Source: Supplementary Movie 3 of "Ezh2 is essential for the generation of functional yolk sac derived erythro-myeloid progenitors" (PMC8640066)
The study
The authors ask what Ezh2, an enzyme that places the repressive histone mark H3K27me3, does in blood formation in the mouse yolk sac. They use knockout embryos and mouse embryonic stem cells differentiated in a dish as a model of yolk sac blood development, with or without Ezh2 inhibitors.

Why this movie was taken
It is the vehicle control (DMSO at day 1 of culture, no inhibitor) for a companion movie with the Ezh2 inhibitor GSK126. FLK1+ cells (hemangioblast-enriched), isolated from day 3 embryoid bodies, were plated as a blast monolayer culture and filmed in an IncuCyte Zoom. Single panel, greyscale transmitted light, no fluorescent marker. Scale bar 300 µm; printed field 1.70 x 1.27 mm. The printed clock runs from day 0, 0:00 to day 1, 22:40; how its zero relates to plating or DMSO addition is not stated. Frames appear to be about 20 min apart (inferred). The movie caption does not explain the yellow arrow.

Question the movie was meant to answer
How do the shape, number and arrangement of the cells change, if at all, in control culture over this period?

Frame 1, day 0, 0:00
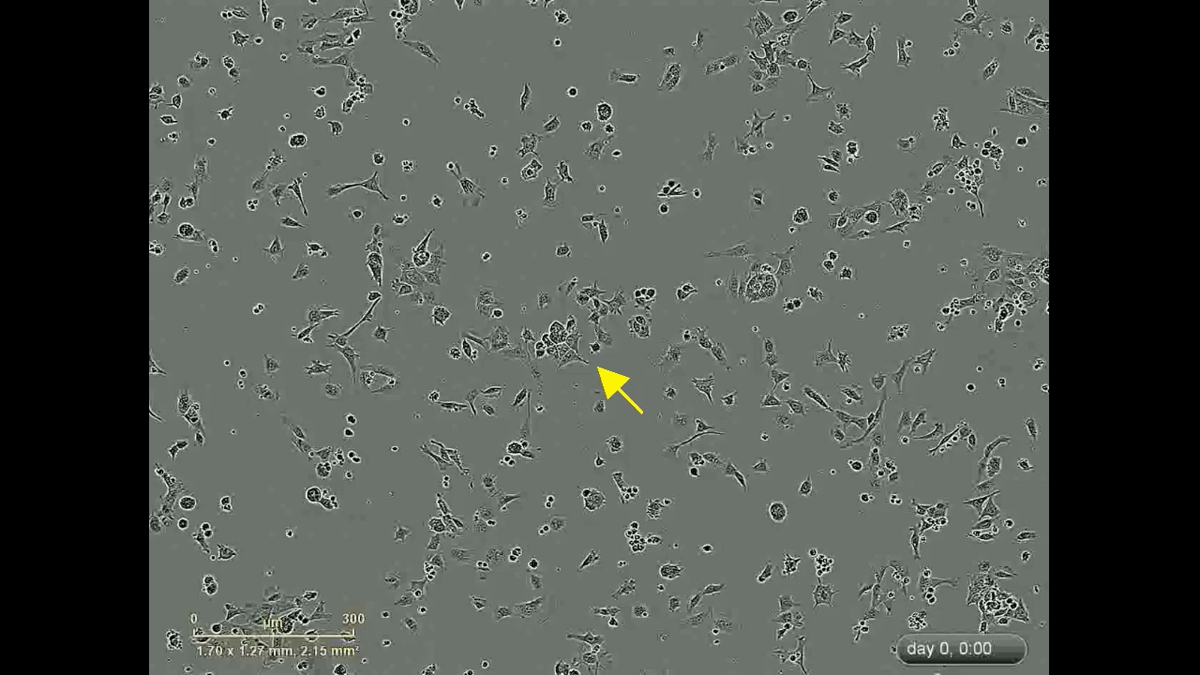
These are FLK1+ mesoderm cells, a population enriched for hemangioblasts, the precursors that can make both endothelium and blood. In blast cultures like this one, other work shows that such cells attach and proliferate into clusters, pass through a hemogenic endothelial stage, and then some round up and detach as blood progenitors (the endothelial-to-hematopoietic transition), while others remain adherent as endothelium or smooth muscle. Ezh2, the catalytic subunit of PRC2, places H3K27me3 and helps keep lineage genes silent, so inhibiting it could shift the timing or balance of these fates. This DMSO culture keeps Ezh2 uninhibited and supplies the baseline for the GSK126 movie.

The population is now sparse and mostly unorganised. Many cells have gripped the substrate and polarised into flat, spindle or star shapes with protrusions, so adhesion and probably migration are under way, but they form only short chains and small islands separated by bare substrate. Rounded, refractile cells lie singly or in clumps; without a marker they could be poorly attached, dividing, dying or early blood cells. The arrowed island already combines spread cells with rounded ones, so it may be an early colony, though one frame cannot distinguish clonal growth from aggregation.

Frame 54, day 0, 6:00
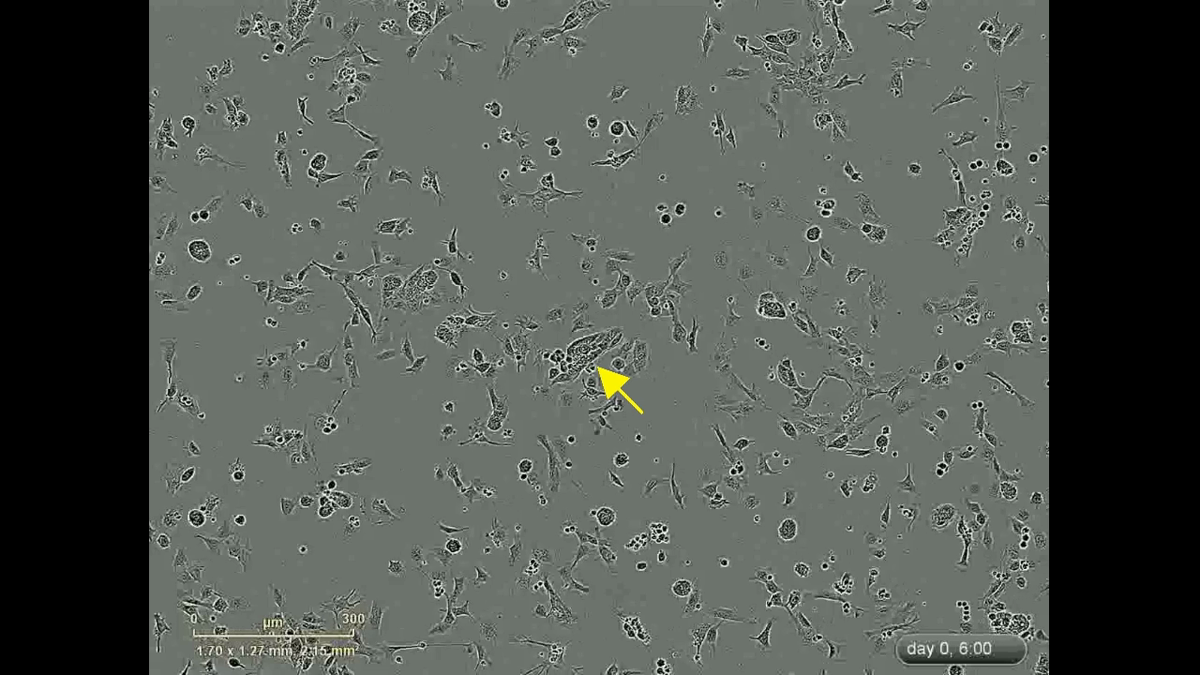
The FLK1+ cells are actively migrating, which confirms the motility suspected earlier, and some are beginning to assemble into cohesive colonies. Spread cells change shape and neighbours from hour to hour, and most of their chains form and break up again, so these contacts are probably exploratory, driven by actin-based protrusion and adhesion turnover. The arrowed island behaves differently: its loose cells draw together within about two hours, loosen somewhat, then pack into an elongated, sharply bounded cluster over 100 µm long. Gathering this quickly points to aggregation and stronger cell-cell adhesion, perhaps through cadherins, rather than division alone, although some proliferation may contribute. A cluster to its right also condenses as its surrounding cells disperse.

The cells cover modestly more of the substrate, from about a third to nearly two-fifths, through spreading, division or both. Grape-like groups of small round cells largely stay where they are, which fits poorly attached or dying cells, though early blood cells cannot be excluded. No wave of rounding and release is evident, so blood emergence is not yet demonstrated.

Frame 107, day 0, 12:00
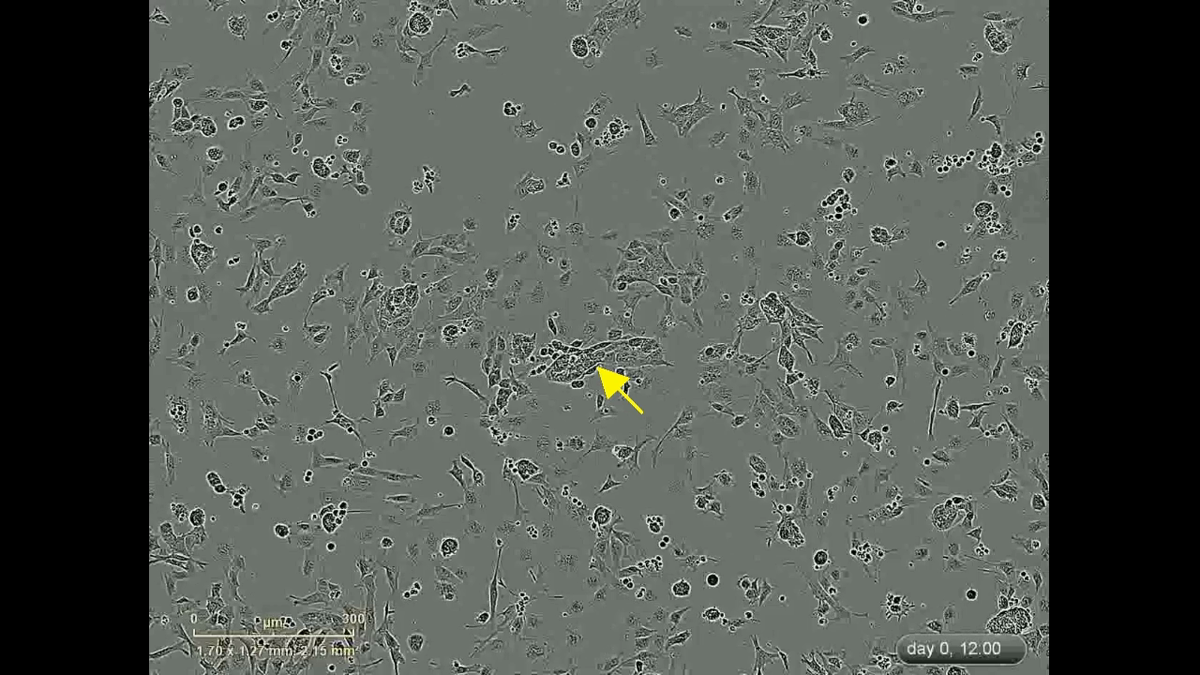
The control cells are organising further: the arrowed colony remodels and enlarges instead of staying as the compact cluster it was at 6:00. Its outline loosens within two hours and rounded cells become prominent among the spread ones. From about 9:00 its cells realign and reach sideways, joining flat neighbours, until the colony is roughly 250 µm long with a drawn-out, spindle-rich end. This points to continuing recruitment and rearrangement through cell-cell adhesion and traction, with division a possible but unresolved contributor. Spread cells also gather around a persistent rounded clump to its right, and a flat, cohesive patch forms above the colony, perhaps an early endothelial-like sheet, though shape alone cannot assign identity.

Elsewhere most cells remain single and mobile, but together they cover more of the substrate, reaching about half. One grape-like group below the colony breaks up and shrinks, so not all such groups stay put; this favours weak attachment or death over an expanding blood colony. The rounded cells in the arrowed colony remain ambiguous, and no sustained release of blood-like cells is visible.

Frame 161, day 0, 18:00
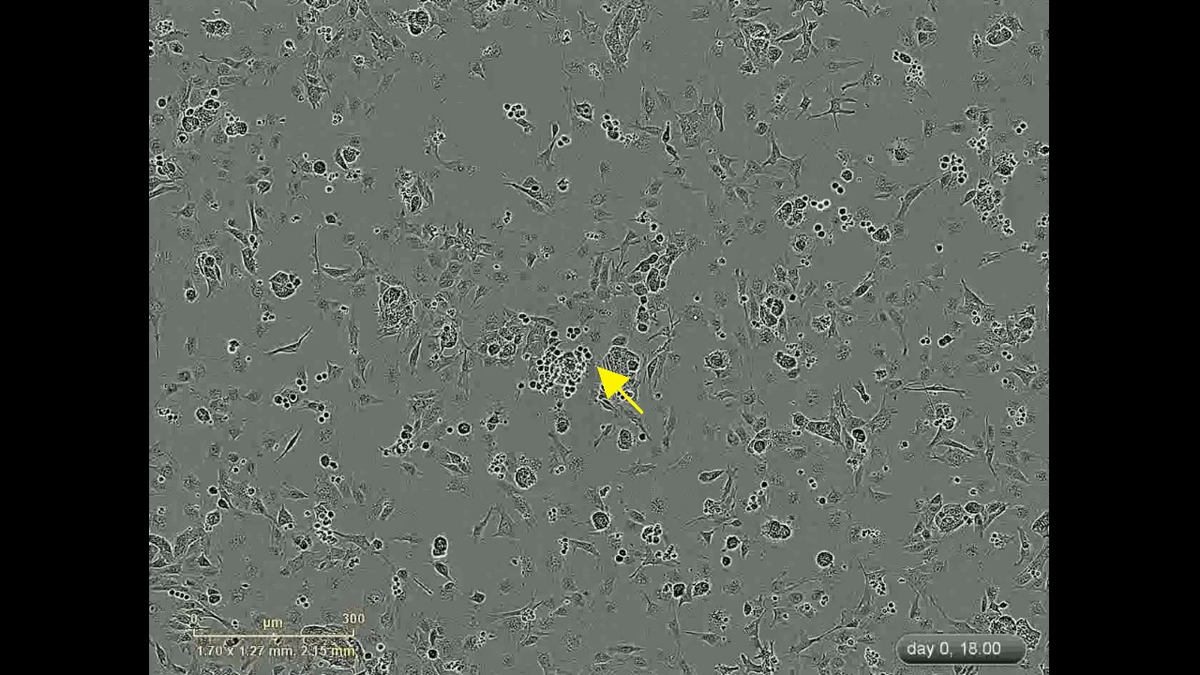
The arrowed colony splits into two parts that behave differently, and its left part gives the clearest sign yet of blood-like cell emergence. By about 14:00 its left cells have rounded and clumped around a compact, textured body about 60-70 µm across, while the right cells stay joined as a flat patch. Around 15:00 the two separate, and the patch contracts into a compact, still adherent island. From 16:00 small, refractile round cells accumulate by the dozen around the left body, which persists as a core and becomes partly hidden among them.

Rounding at an organised colony, with cells staying close by, fits endothelial-to-hematopoietic transition, in which cells probably lose junctions and substrate adhesion as a blood programme takes over. Blast colonies in other work contain a core structure that includes hemogenic endothelium and gives rise to blood cells [PMC7648599], and this core may be its counterpart. Division may add to the number of round cells. Apoptosis or simple detachment could look similar, and no marker settles it.

The change is local: elsewhere cells keep moving without a general wave of rounding. The flat patch above the colony narrows into a strand with rounded cells, so my suggestion of an early endothelial-like sheet now looks weaker.

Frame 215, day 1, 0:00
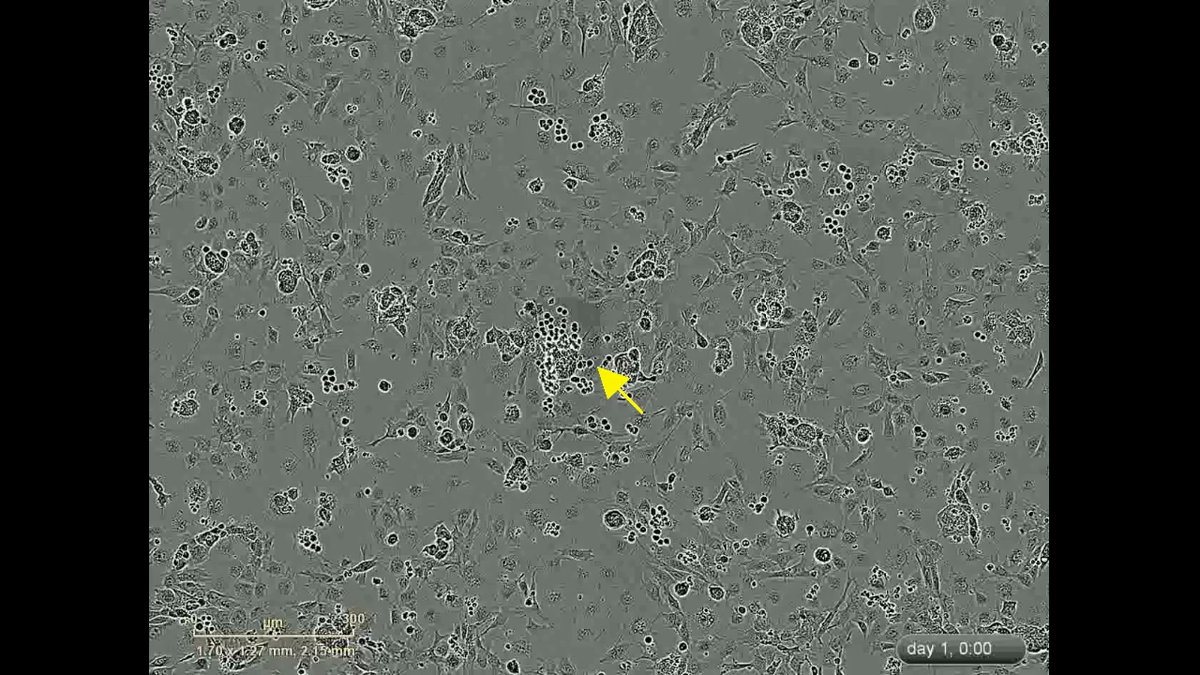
The arrowed colony keeps producing or gathering blood-like cells around its persistent textured core, which strengthens the case for endothelial-to-hematopoietic transition. The round, refractile cells become more numerous and form a cluster around the core that broadens by 23:00, then rearranges within an hour into a column about 180 µm long. Such quick reshaping suggests weak adhesion and mobile cells. A small round-cell group just above, only about four cells at 18:00, has roughly ten by 22:00 and later joins the column, while others gather below. The cells stay bright, intact and fairly uniform for hours, which argues against widespread apoptosis; continued rounding, division and recruitment could all add to their number.

Adherent cells persist alongside: the compact island to the right stays attached, with round cells now close to it, so the two behaviours still coexist.

Elsewhere, a few small groups also hold or gain round cells, including one below and to the right of the colony. My earlier reading of grape-like groups as mainly dying or poorly attached may therefore be too broad, though blood identity remains unproven without a marker.

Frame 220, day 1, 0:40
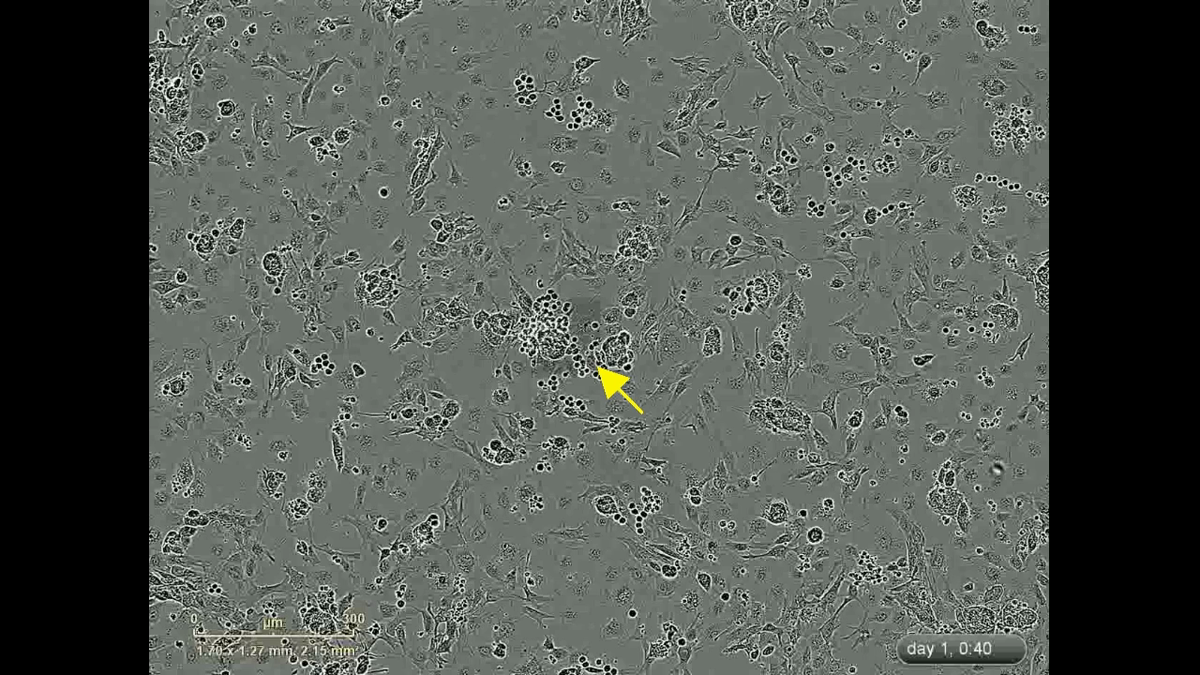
The blood-like cells in the arrowed colony are repacking rather than clearly multiplying: within 40 minutes their column shortens from about 180 µm to about 130 µm. The colony's persistent, textured core now lies at the lower end of the gathering as the round cells around it draw up, while a few round cells below are left as a separate small group. Such quick, reversible packing fits cells with weak substrate adhesion that still hold on to each other or to the adherent cells beneath, as expected late in endothelial-to-hematopoietic transition, though medium movement could also shift loose cells.

Round cells at the colony's right edge move toward the adherent island and now nearly bridge the gap. The island itself draws in its outgrowths and becomes rounder, with round cells along its border. It may be starting to shed cells too, or simply catching its neighbour's.

Elsewhere, round-cell groups rearrange but mostly stay together, and spread cells persist, so release remains local. The whole field jumps by about 30 µm between 0:20 and 0:40, so only movements relative to neighbours count.

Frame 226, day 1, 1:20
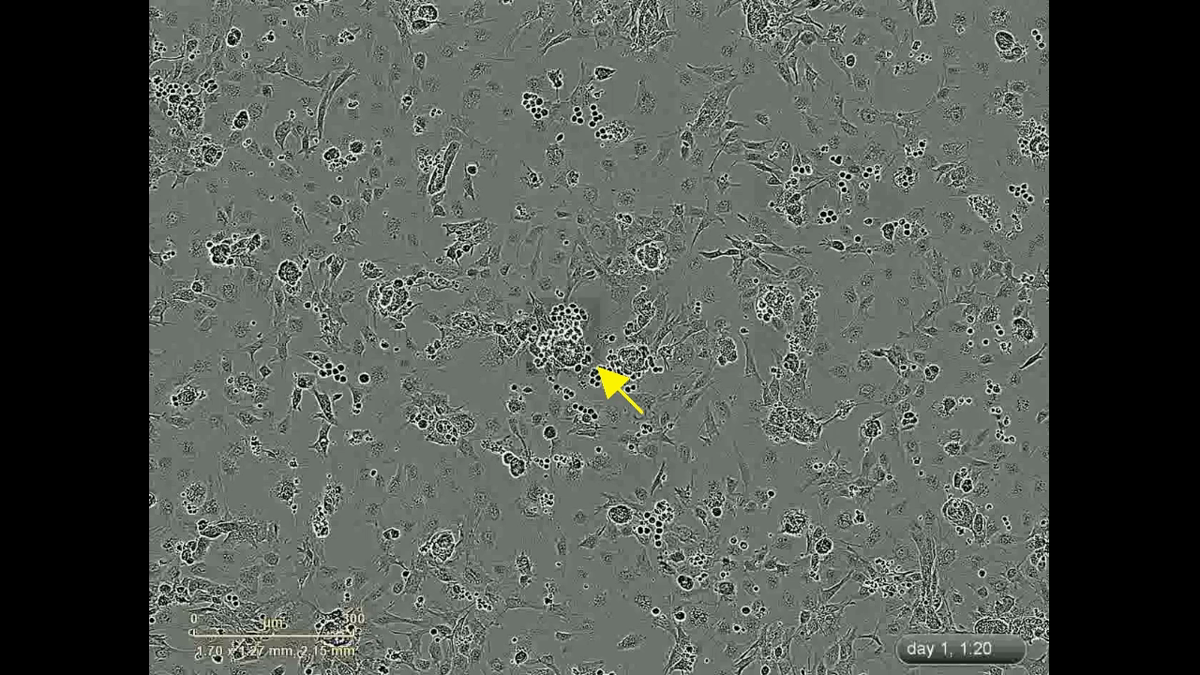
The blood-like cells of the arrowed colony now hold their arrangement, so the rapid repacking has eased and this stretch shows maintenance more than new emergence. The round cells remain as a loose cap above the dense core, together still about 120-130 µm long, with no clear rise in number. Staying gathered this way fits weak attachment to one another or to adherent cells beneath.

The neighbouring island remains adherent: it is compact and sharply bounded at 1:00, then broadens and becomes irregular by 1:20, so the rounding I noted earlier was transient rather than the start of wholesale release. Round cells now sit along its lower and right borders as well as toward the colony. They could be shed locally or have moved around from the colony; neither origin can be traced.

Farther right, an elongated adherent cluster loosens into a lobed patch, probably through shifting cell-cell contacts and traction. Round-cell groups below the colony rearrange but persist, so emergence, if that is what this is, still looks local.

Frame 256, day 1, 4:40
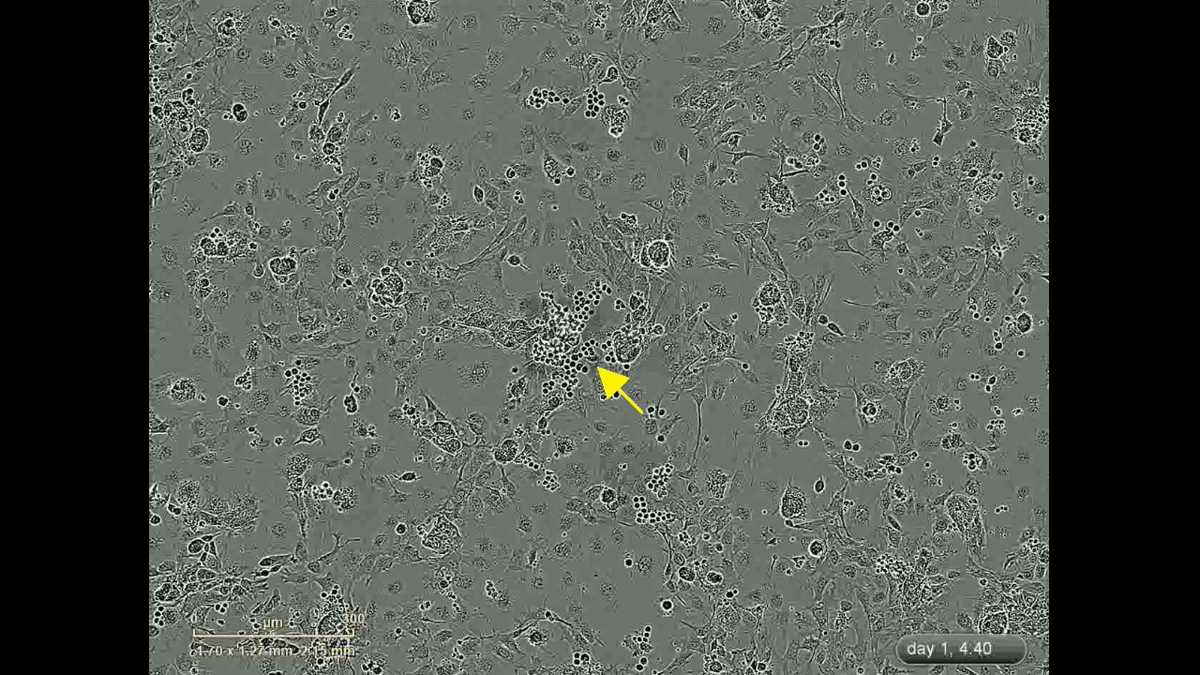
The arrowed colony resumes expansion after its brief pause, and more of its area takes on a blood-like form. From about 2:20, round cells extend from its cap as a narrow arm, and by 4:00-4:40 others spread below the dense core, so the gathering now spans roughly 220 µm. The core is increasingly hard to see behind separate, bright, round cells. It may be a reservoir of closely packed or still-rounding cells that are loosening their contacts, as in endothelial-to-hematopoietic transition, or round cells may be climbing over a core that persists beneath. Visible round cells appear more numerous, but unpacking, joining of the small groups below and division could each contribute.

The cells remain together instead of dispersing, which suggests residual adhesion. They also fill much of the gap to the neighbouring island, which stays compact and attached, while a flat, tapering strand of adherent cells persists on the colony's other side. Release thus still coexists with adherent fates. Elsewhere, small round-cell groups persist and repack, but none matches this colony's expansion.

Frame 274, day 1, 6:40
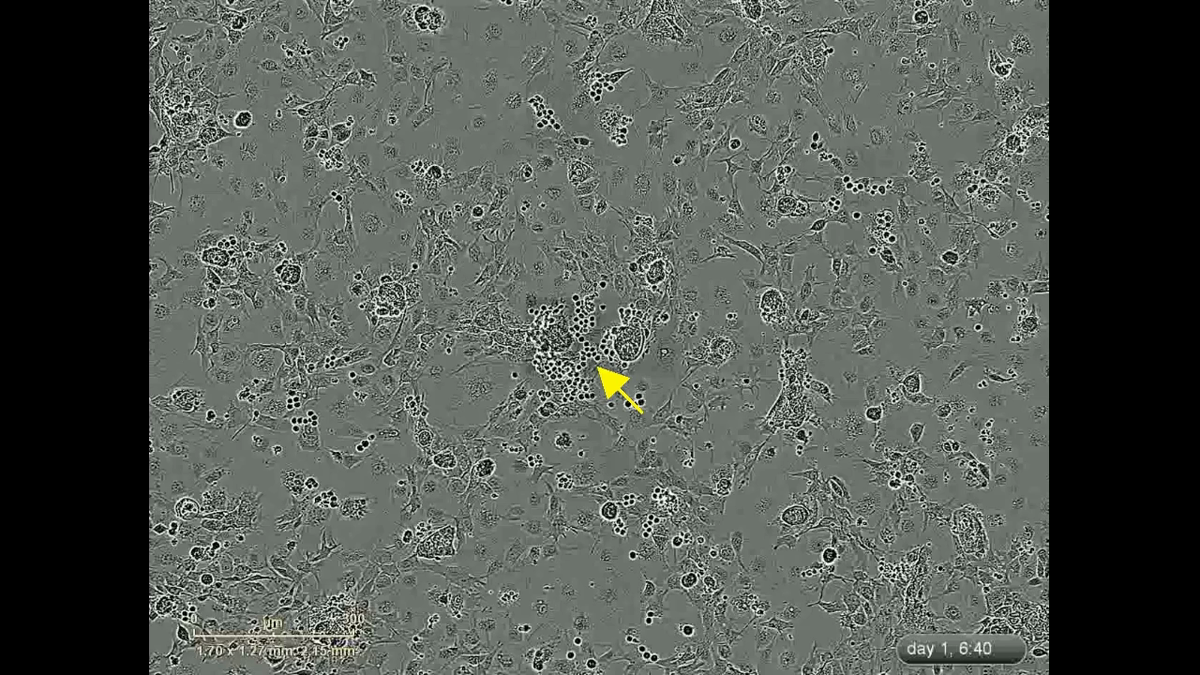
The blood-like cells of the arrowed colony now reorganise around an adherent-looking core, with at most a modest rise in the number that can be seen separately. A textured, tightly packed body shows again within the colony by 5:20-5:40 and is sharply bounded by 6:20-6:40, while separate round cells border it above, below and toward the neighbouring island. The whole gathering still spans roughly 200-220 µm. This weakens the reading of the core as a reservoir simply unpacking into round cells: it more likely contains cohesive adherent cells that contract and relax beneath or among loosely held progenitors. The flat strand beside the colony bundles tightly against this core at 5:40, then splays into a fan by 6:40 while staying joined to it, so its cells probably gripped and eased rather than being drawn in.

The neighbouring island also pulls in its upper outgrowth and rounds up, probably through actomyosin tension and cell-cell adhesion, yet stays attached. Round cells collect between the two bodies, so their origin remains unresolved. Elsewhere, the round-cell group below the colony loosens among spread cells, which fits weak cohesion.

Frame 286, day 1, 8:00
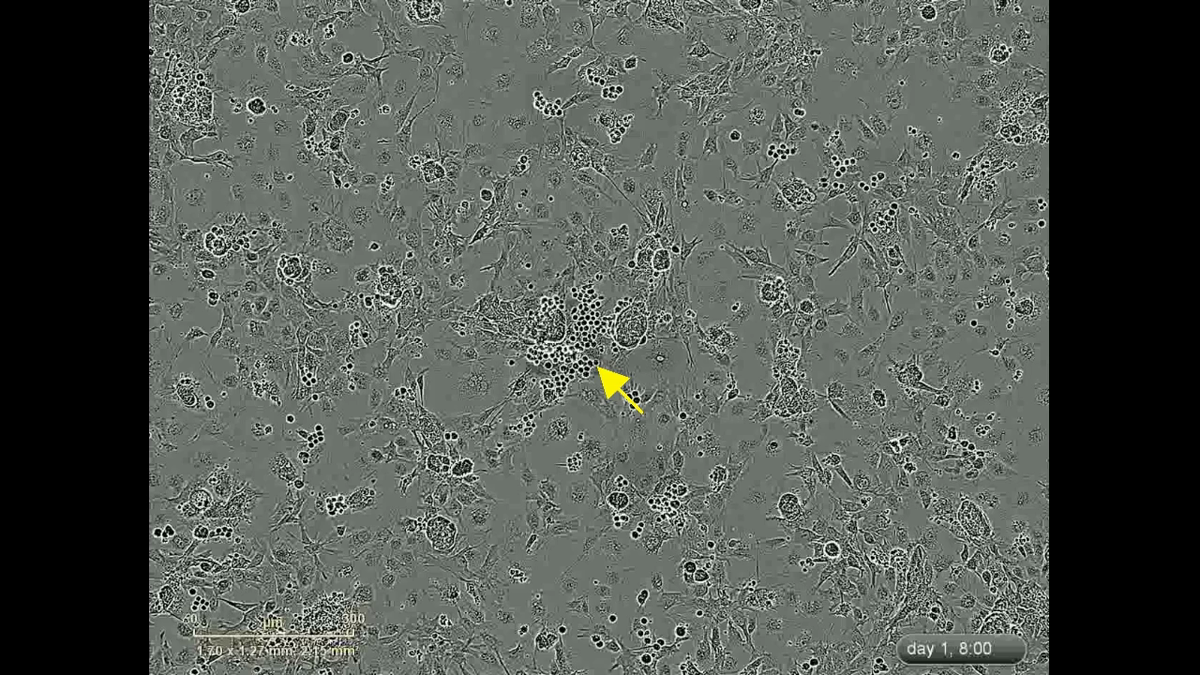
The arrowed colony's blood-like cells are spreading from around the core into the space beside it, and by 8:00 they form a nearly continuous, tightly packed layer reaching the neighbouring island. The upper column and lower group, separated by a sparse stretch at 6:40, broaden and merge by 7:20, and the gap then fills further. The gathering still spans about 215 µm lengthwise, so it gets denser rather than longer. More separate round cells are visible, which fits continued emergence or division, but sideways movement and unstacking from the core could contribute.

The textured core stays compact throughout, supporting a cohesive, attached body beside loosely held progenitors. The island's border softens around 7:40 and sharpens again, probably as tension fluctuates, without breaking up.

A fan of flat cells remains joined to the core's far side. Adherent and blood-like states still coexist, and round-cell groups elsewhere remain much smaller.

